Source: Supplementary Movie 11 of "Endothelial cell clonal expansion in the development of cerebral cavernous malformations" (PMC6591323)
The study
Cerebral cavernous malformations are blood-vessel lesions of the brain caused by loss of a CCM gene. The authors use mice and cultured mouse endothelial cells to study how cells lacking Ccm3 and wild-type cells contribute to these lesions.

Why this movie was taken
It is part of the cell culture work on how the two cell types behave side by side. Immortalised mouse lung endothelial cells were grown to confluence on the two sides of a silicone insert; the insert was removed and the cells were left to close the gap. Confocal filming began once the layers had met, so time zero is not first contact. LifeAct labels filamentous actin, fused to mCherry (red) or EGFP (green). Left panel (control): Ccm3+/+ red and Ccm3+/+ green. Right panel: Ccm3-/- red and Ccm3+/+ green. Printed clock (h:min:s.ms) runs from 0 to about 2 h 33 min. The supplement gives one image per 2 min, but the frame count suggests about 30 s per frame, so the interval is unsure. Scale bar 100 µm.

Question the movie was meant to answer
How do the cells on each side of the border behave after contact, and does this depend on the genotype of the neighbouring layer?

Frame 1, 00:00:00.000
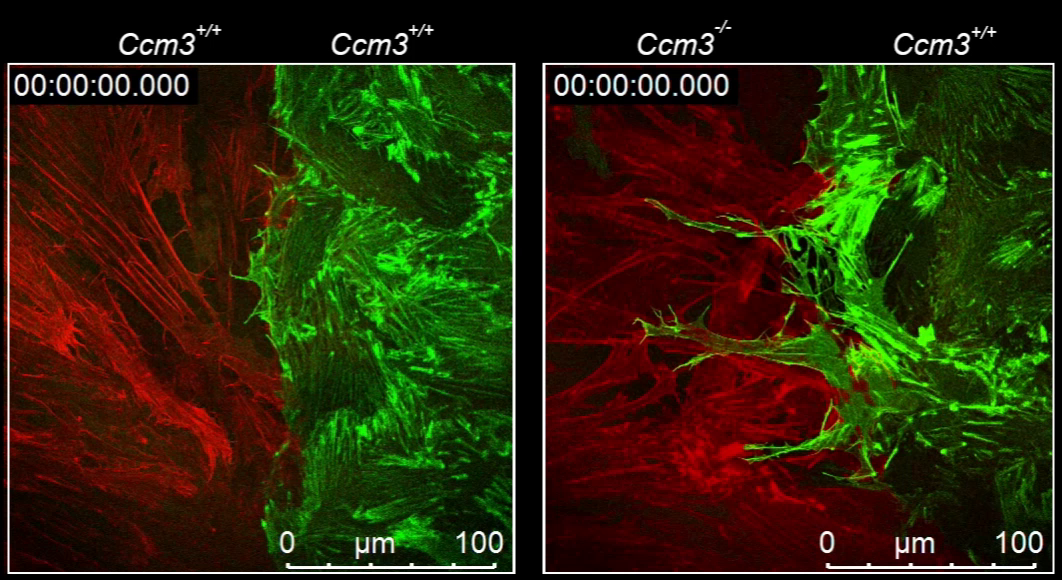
Two confluent sheets of lung endothelial cells have closed a gap and now share a border. Migrating endothelial cells push out lamellipodia and filopodia by actin polymerisation and pull on stress fibres anchored at focal adhesions. In other work, cells meeting a like neighbour usually curb protrusion and build VE-cadherin junctions. CCM3 acts with GCKIII kinases, and its loss elsewhere raises Rho/ROCK contractility and weakens junctions. The experiment asks whether wild-type cells treat a Ccm3-/- neighbour differently from a wild-type one.

In the control, the LifeAct-EGFP cells already hold a fairly even front, with only short spikes reaching the LifeAct-mCherry sheet, and both sides carry abundant stress fibres, as expected of spread, adherent cells. Against the knockout layer, the wild-type front is broken: cells are elongated, with dense actin bundles, and several send branched, filopodia-tipped processes some 50 to 100 µm into Ccm3-/- territory. The mutant cells still have stress fibres, so they have not lost contractile actin.

The difference therefore predates filming. One frame cannot show whether these processes are advancing or retracting, or whether they pass over, under or between the mutant cells. A response to the mutant neighbour is plausible, but one field per condition could also reflect local variation in how the fronts met.

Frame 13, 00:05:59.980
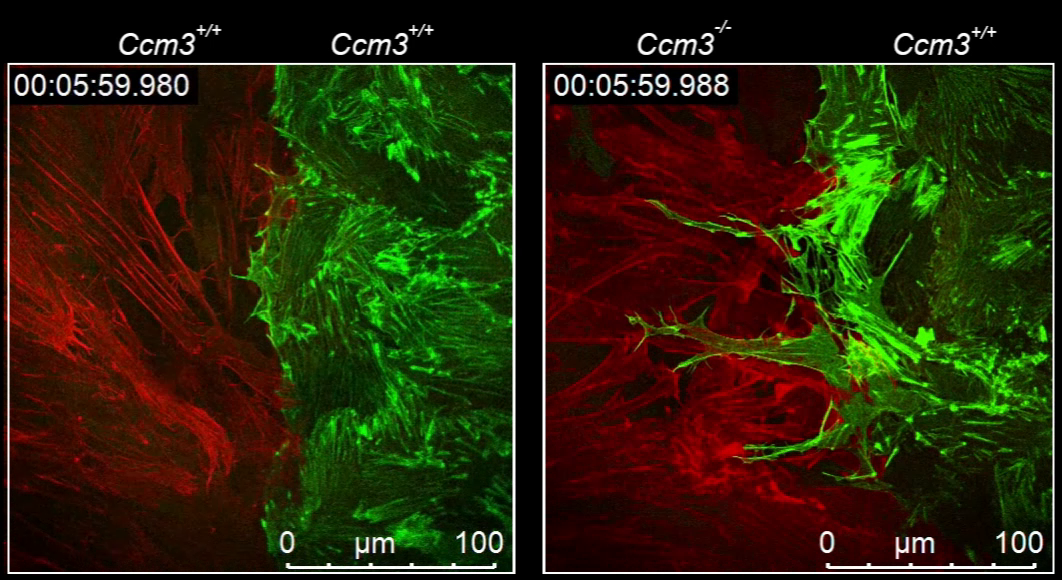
Both borders mostly hold their arrangement over these six minutes, with actin remodelling at the edges and no bulk cell movement. Against the Ccm3-/- layer, the tips of the middle and lower wild-type processes gain perhaps 5 µm, while the upper one stays put. The middle tip reshuffles its filopodia as it goes, so it is probably still polymerising actin and probing, but the gain is close to the size of that reshuffling and could yet reverse. The stalks and the dense bundles behind them barely shift, suggesting that the cell bodies are anchored by adhesions and are not yet being pulled forward.

In the control, the wild-type front keeps its short spikes without net advance, and stress fibres on both sides stay largely in place, as expected where like cells restrain each other. The long processes are therefore stable, with no sign of general withdrawal. Whether they are invading is still open, as is their height relative to the mutant cells.

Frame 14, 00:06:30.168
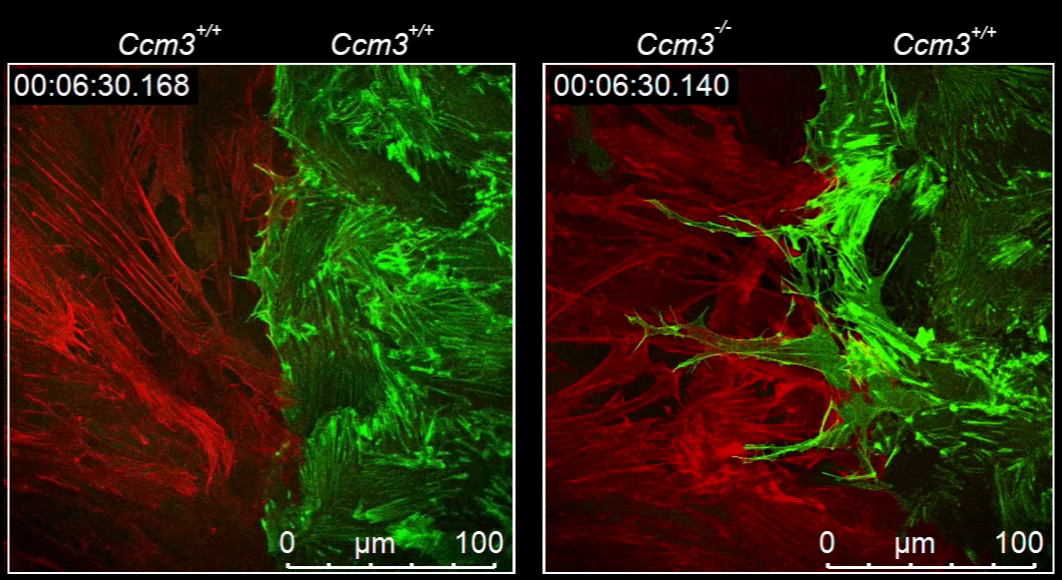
Neither border visibly changes over these 30 seconds. The wild-type processes in the Ccm3-/- layer keep their tips, branches and stalks in place, and the dense actin bundles behind them hold the same arrangement. The control front likewise keeps its short spikes and stress fibres. The mCherry signal looks a little stronger and smoother across both fields at once, so it should not be read as mutant or control cells gaining filamentous actin.

This stillness fits structures held by adhesions under steady tension. In other cells, stress fibres and mature focal adhesions typically last for many minutes, while filopodia can move by micrometres per minute. The lack of clear tip movement therefore rules out a fast burst of extension or a sudden recoil here, but not slow advance. The small gains noted earlier at the middle and lower tips have neither continued detectably nor reversed.

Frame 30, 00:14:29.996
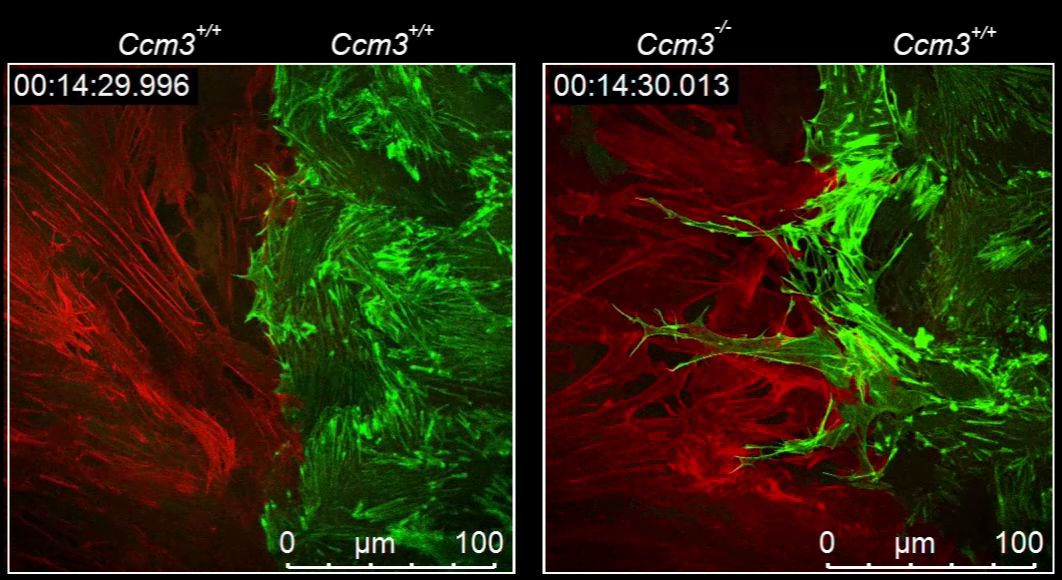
The wild-type cells keep their hold inside the Ccm3-/- layer and extend it slowly. The leading branch of the middle process lengthens by about 6 µm over eight minutes, pushing a thin filopodium ahead, and the opposing arm of its fork gains about 3 µm. The upper tip gains a few micrometres at most, and the lower one rearranges its filopodia without clear progress. Stalks and dense bundles barely move, so local actin assembly at the tips probably drives the extension, while adhesions still hold the cell bodies in place.

Deep in the mutant layer, a faint, isolated LifeAct-EGFP band bulges a rounded lobe of several micrometres toward the upper tip. It is probably another, weakly labelled wild-type cell.

In the control, the wild-type front stays put and its longest mid-border spike shortens by a few micrometres, as probing that is not sustained would look. The mutant cells are not visibly giving way: the dark spaces among them beside the middle process shrink slightly rather than open, and near the base of the upper process a mutant edge moves a few micrometres forward, into openings in the wild-type cell's actin mesh.

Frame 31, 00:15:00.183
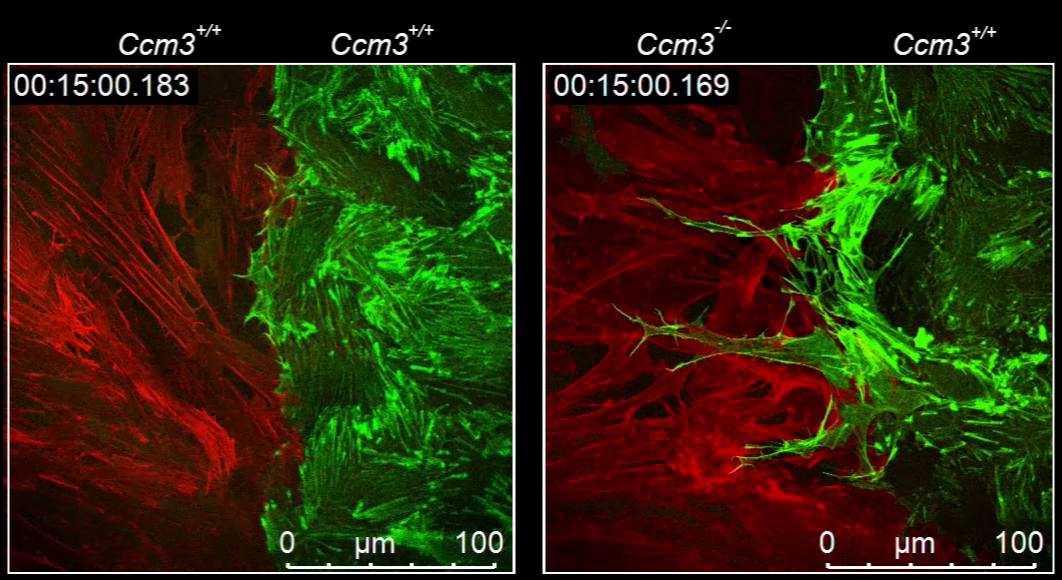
Neither border visibly moves in these 30 seconds. Inside the Ccm3-/- layer, the wild-type processes keep their forked tips, side filopodia and stalks, and the control front keeps its short spikes. This doesn't argue against slow invasion: at the middle process's recent pace, about 0.7 µm per minute, its tip would gain less than 0.4 µm, too little to resolve here. It does rule out a sudden recoil, so adhesions are probably still holding the processes against the pull of their actin bundles.

The wild-type cells at the mutant border also keep a thin process pointing back toward their own sheet, across a dark area. They may be partly separated from the cells behind, but weakly labelled cells could fill that space.

The mutant layer's mCherry texture shifts without matching cell movement, which fits a fluctuation in signal or focus rather than actin remodelling.

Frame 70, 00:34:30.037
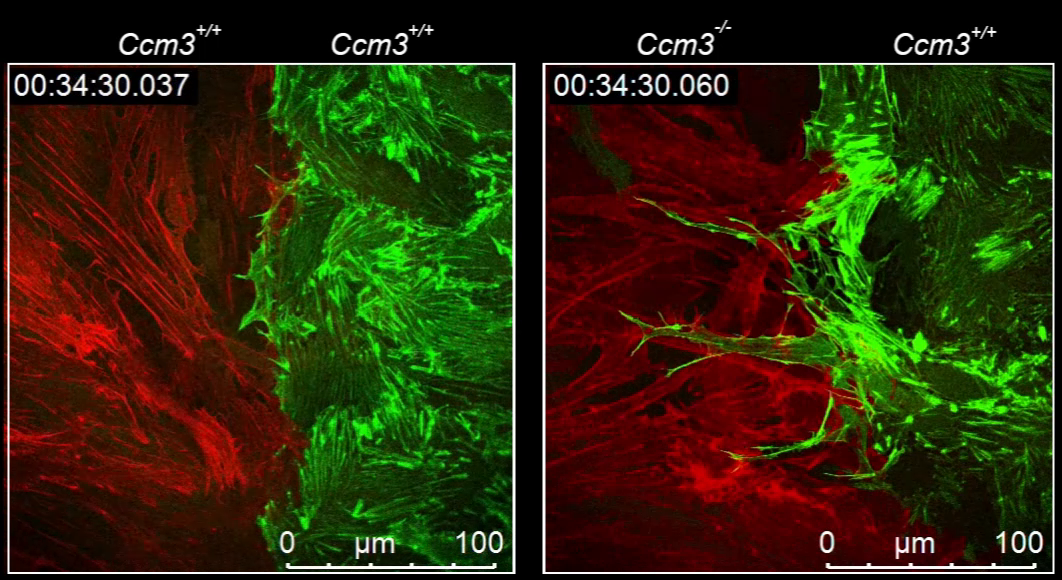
The wild-type cells in the Ccm3-/- layer keep their foothold, but the middle tip gains no ground. It pushes about 3 µm further in the first five minutes, slips back by roughly 6 µm over the next ten, then starts to recover, ending close to its earlier reach. The lower process gains roughly 5 µm late in the interval, as the sheet-like cell area at its base narrows. The upper tip holds.

The faint LifeAct-EGFP band creeps forward by about 10 µm until its front almost meets that tip, which suggests a wild-type cell migrating within the mutant layer.

Behind the front, the thin process pointing back toward the wild-type sheet shortens steadily, from about 25 µm to a stub. This looks like release of rear adhesions followed by actomyosin contraction, and it could free membrane and actin for the front.

The control front is not static either. One spike lengthens by about 5 µm and broadens at its base, and the wild-type edge below it moves a few micrometres into the mCherry sheet. Behind the edge higher up, a pocket where mCherry-positive actin shows through widens. Brief, local advance therefore occurs between like cells, but long processes do not form.

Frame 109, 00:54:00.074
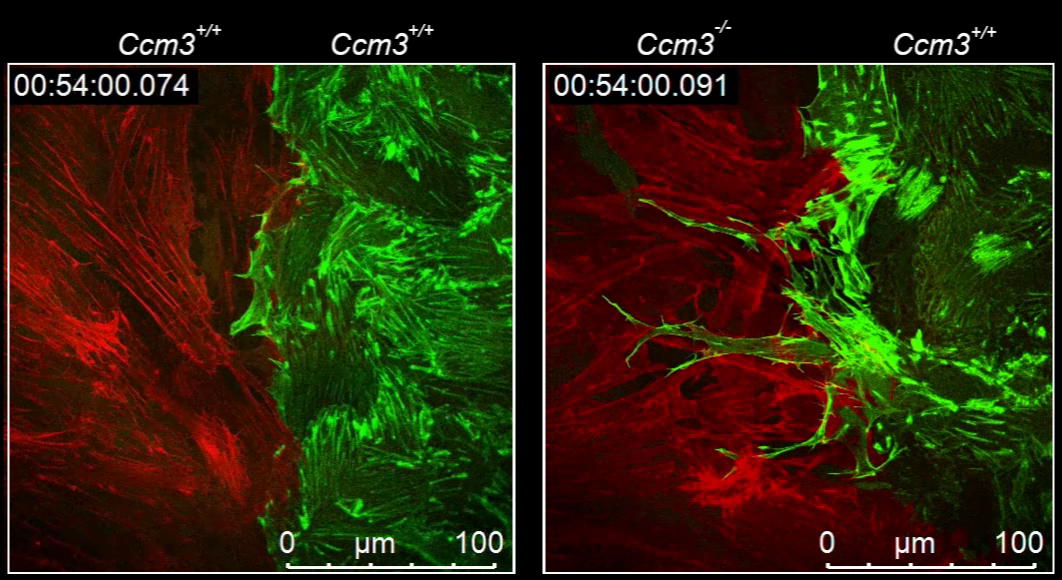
The wild-type cells resume pushing into the Ccm3-/- layer at the middle process. Its leading branch extends gradually by roughly 10 µm over about 20 minutes, so its advance is intermittent. The opposing branch curves and lengthens by about 5 µm, the lower tip gains about 3 µm, and the upper tip stays put. Each tip is therefore probably governed by its own actin assembly and adhesion.

The faint LifeAct-EGFP band sends a narrow extension of about 10 µm past the upper tip. It passes that tip rather than stopping, as a migrating cell would.

At the base of the middle process, the sheet-like area narrows and its actin bundles become denser, as actomyosin contraction against held adhesions could produce. The hub gathers a fan of short bundles facing the mutant layer, between the upper and middle processes.

One dark patch in the mutant layer beside the middle process enlarges by about a third. Loosening junctions or cell retraction could explain it, though thin, actin-poor cytoplasm would look the same.

In the control, the longest spike gains about 5 µm and fills out into a tapered bulge, while the mCherry-positive pocket behind the edge grows by about a third and a second one appears below it. Wild-type cells therefore remodel contact with wild-type neighbours too, without long branched processes.

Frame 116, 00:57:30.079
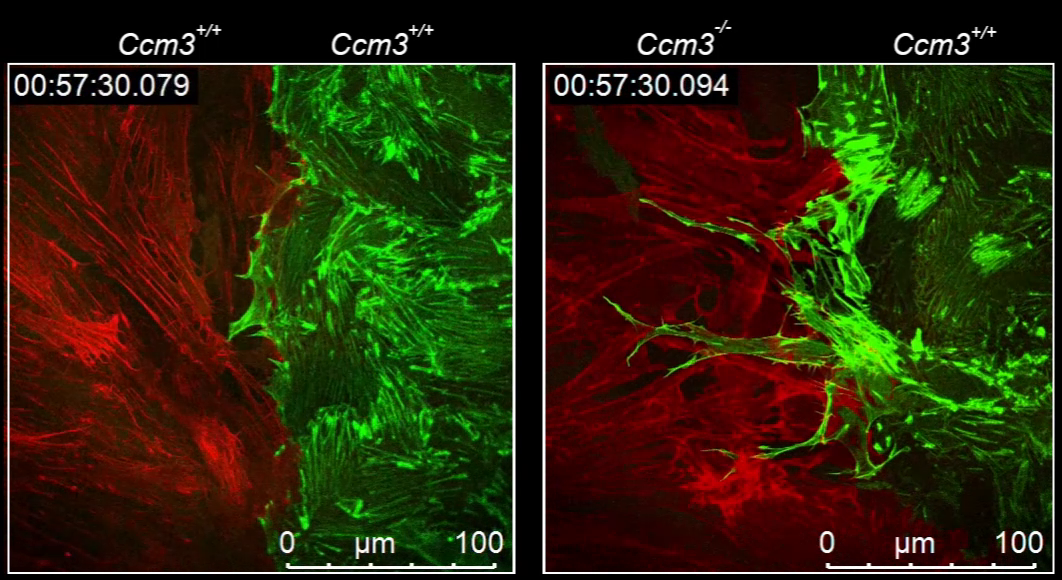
The wild-type cells hold their position in the Ccm3-/- layer, with no clear advance or withdrawal over three and a half minutes. The upper and middle tips, their forks and their stalks stay in place. At its recent pace the middle branch would gain only about 2 µm, so this could be a pause or slow growth too small to see. The lower process probably sends a fine filopodium about 3 µm further, though its weak signal makes that uncertain. The dense bundles behind also keep their arrangement, consistent with adhesions balancing actomyosin tension.

Around the middle process, the largest dark patch in the mutant layer widens by about a quarter while the mCherry signal around it stays level. Dimming alone therefore does not explain it, though LifeAct cannot distinguish a true gap from a thin, actin-poor part of a cell.

At the control front, the tapered bulge still creeps forward, by 2 to 3 µm.

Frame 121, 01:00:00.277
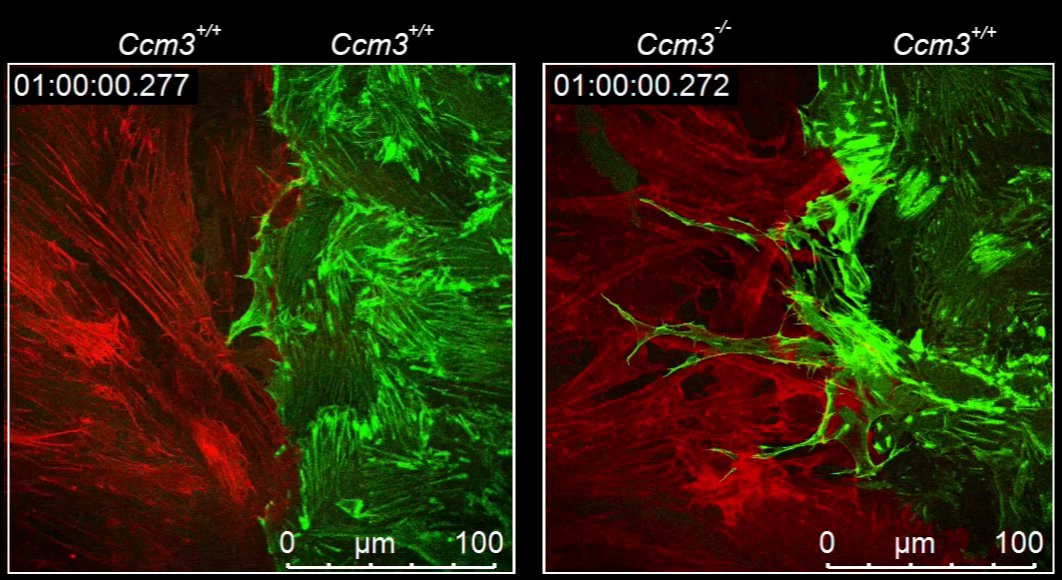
The wild-type cells neither advance nor withdraw within the Ccm3-/- layer over these two and a half minutes. The upper and middle processes keep their tips, forks and stalks in place, and the dense actin bundles behind them hold the same arrangement. The middle branch has now made no clear gain for about six minutes, when its earlier pace would have added roughly 3 µm, so a pause is becoming more likely than unresolved slow growth. Adhesions probably hold the process while actin assembly at its tip only balances retraction. The lower process shows its fine forked tip a little more clearly, but without a sustained gain in reach.

The control front keeps its spikes and stress fibres, and its bulge gains 2 µm at most. Brightness shifts back and forth in both sheets without matching edge movement, so there is no evidence of actin loss. The dark patch below the middle process may still be widening slightly, but over so short a time the change is within the noise.

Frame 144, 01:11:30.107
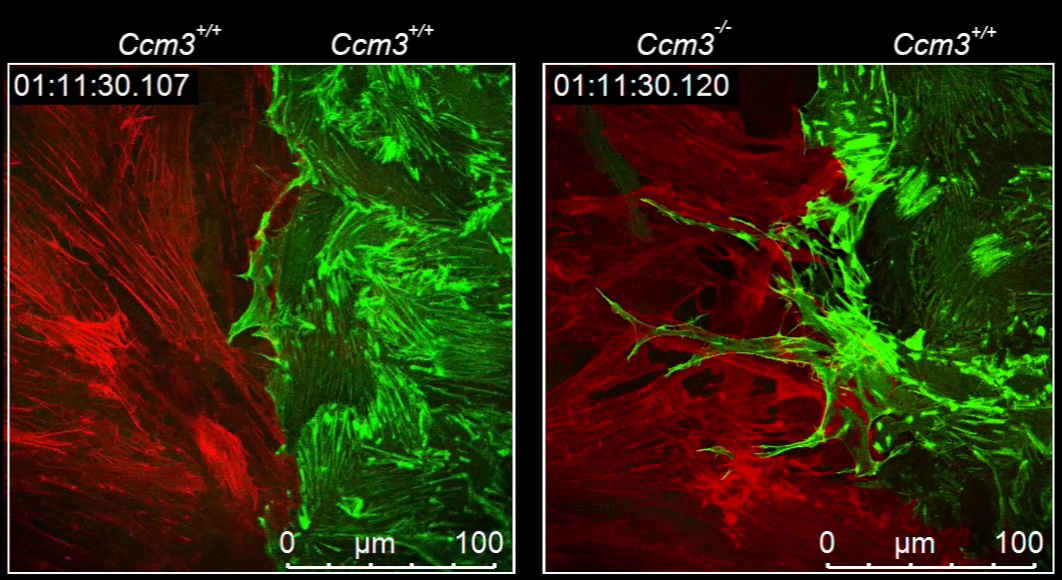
The wild-type cells take further steps into the Ccm3-/- layer at several places. The leading branch of the middle process gains about 4 µm, mostly between minutes 4 and 6 of the interval, then holds. This supports intermittent advance. As it holds, the formerly thread-like branch thickens behind its tip, as expected if a filopodium is being consolidated by incoming cytoplasm and added actin, and perhaps by new adhesions that LifeAct cannot show.

Between the upper and middle processes, the actin hub pushes a spiked, sheet-like bulge about 5 µm into mutant territory. It moves forward as a unit rather than as single filopodia, so a new process may be starting there. The lower process's faint fork also gains about 5 µm, while the upper tip stays put. The faint LifeAct-EGFP band beyond that tip lengthens by several micrometres and widens, which fits a migrating cell.

The actin-rimmed dark patches in the mutant layer end near the size at which they began, after a slight widening in between, so these steps do not visibly depend on larger gaps opening.

The control front keeps its bulge and longest spike without comparable branch growth.

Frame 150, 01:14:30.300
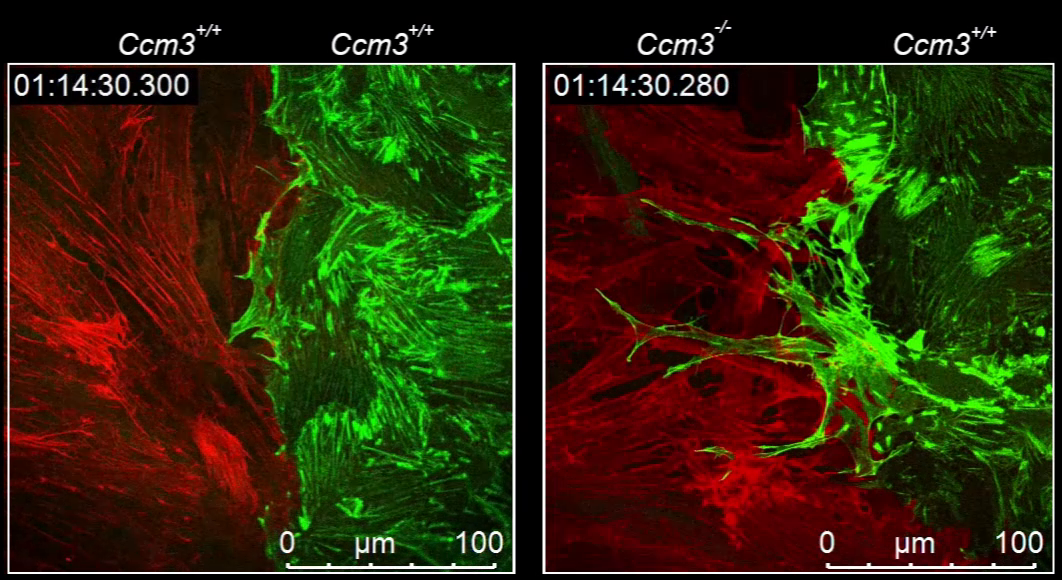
The wild-type cells hold the ground gained by the middle process, while the spiked bulge that began to grow from the hub pushes on. It reaches about 4 µm further into the Ccm3-/- layer in three minutes, more than 1 µm per minute, with filopodia at its edge and stress fibres behind. Steady advance of a broad edge suggests branched actin assembly feeding a new process, although LifeAct does not show the nucleators.

The leading branch of the middle process keeps its reach and its thickened base, so the last step has now lasted about eight minutes without retracting. In other cells, filopodium adhesions that mature commonly last more than ten minutes (PMC4167701), so this persistence fits an anchored branch, although the movie does not show adhesions.

The upper and lower tips and the older stalks stay in place. The dark patch in the mutant layer below the middle process shrinks by about a fifth, so the mutant cells are re-spreading over it rather than opening up, if it was a gap.

The control front holds its bulge and short spikes.

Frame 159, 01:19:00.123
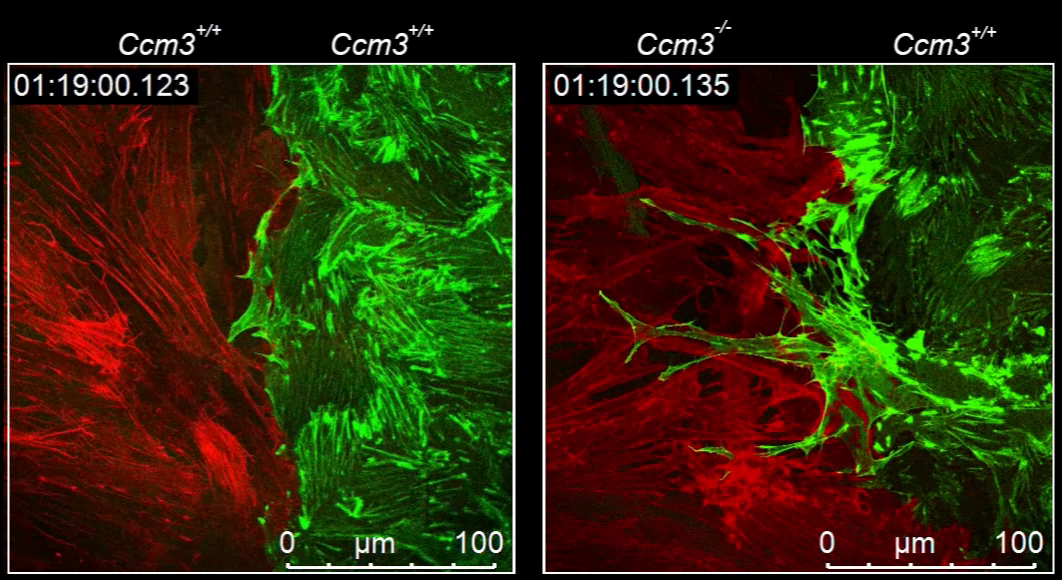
The clearest activity in this interval is the new wild-type process growing from the hub into the Ccm3-/- layer, between the upper and middle processes. Its front advances by roughly 5 to 7 µm in four and a half minutes and narrows toward spiked tips, while its body fills with parallel actin bundles that run back to the hub. The bundles probably carry the tension between new front adhesions and the cell body, so this looks like directed extension rather than filopodial probing.

The older processes keep their footing. The middle process's leading tip slips back by roughly 2 µm, while the side branch below it gains about 3 µm and the faint lower fork about 2 µm. These small changes fit local actin turnover on anchored stalks. In the mutant layer, the dark patch below the middle process keeps shrinking, so invasion beside it does not go with an opening gap.

At the control border, the mCherry-positive pockets behind the narrow LifeAct-EGFP edge keep their size. The two wild-type sheets remain interlocked there, with mCherry cells showing through or between EGFP cells, but neither front gains ground visibly.

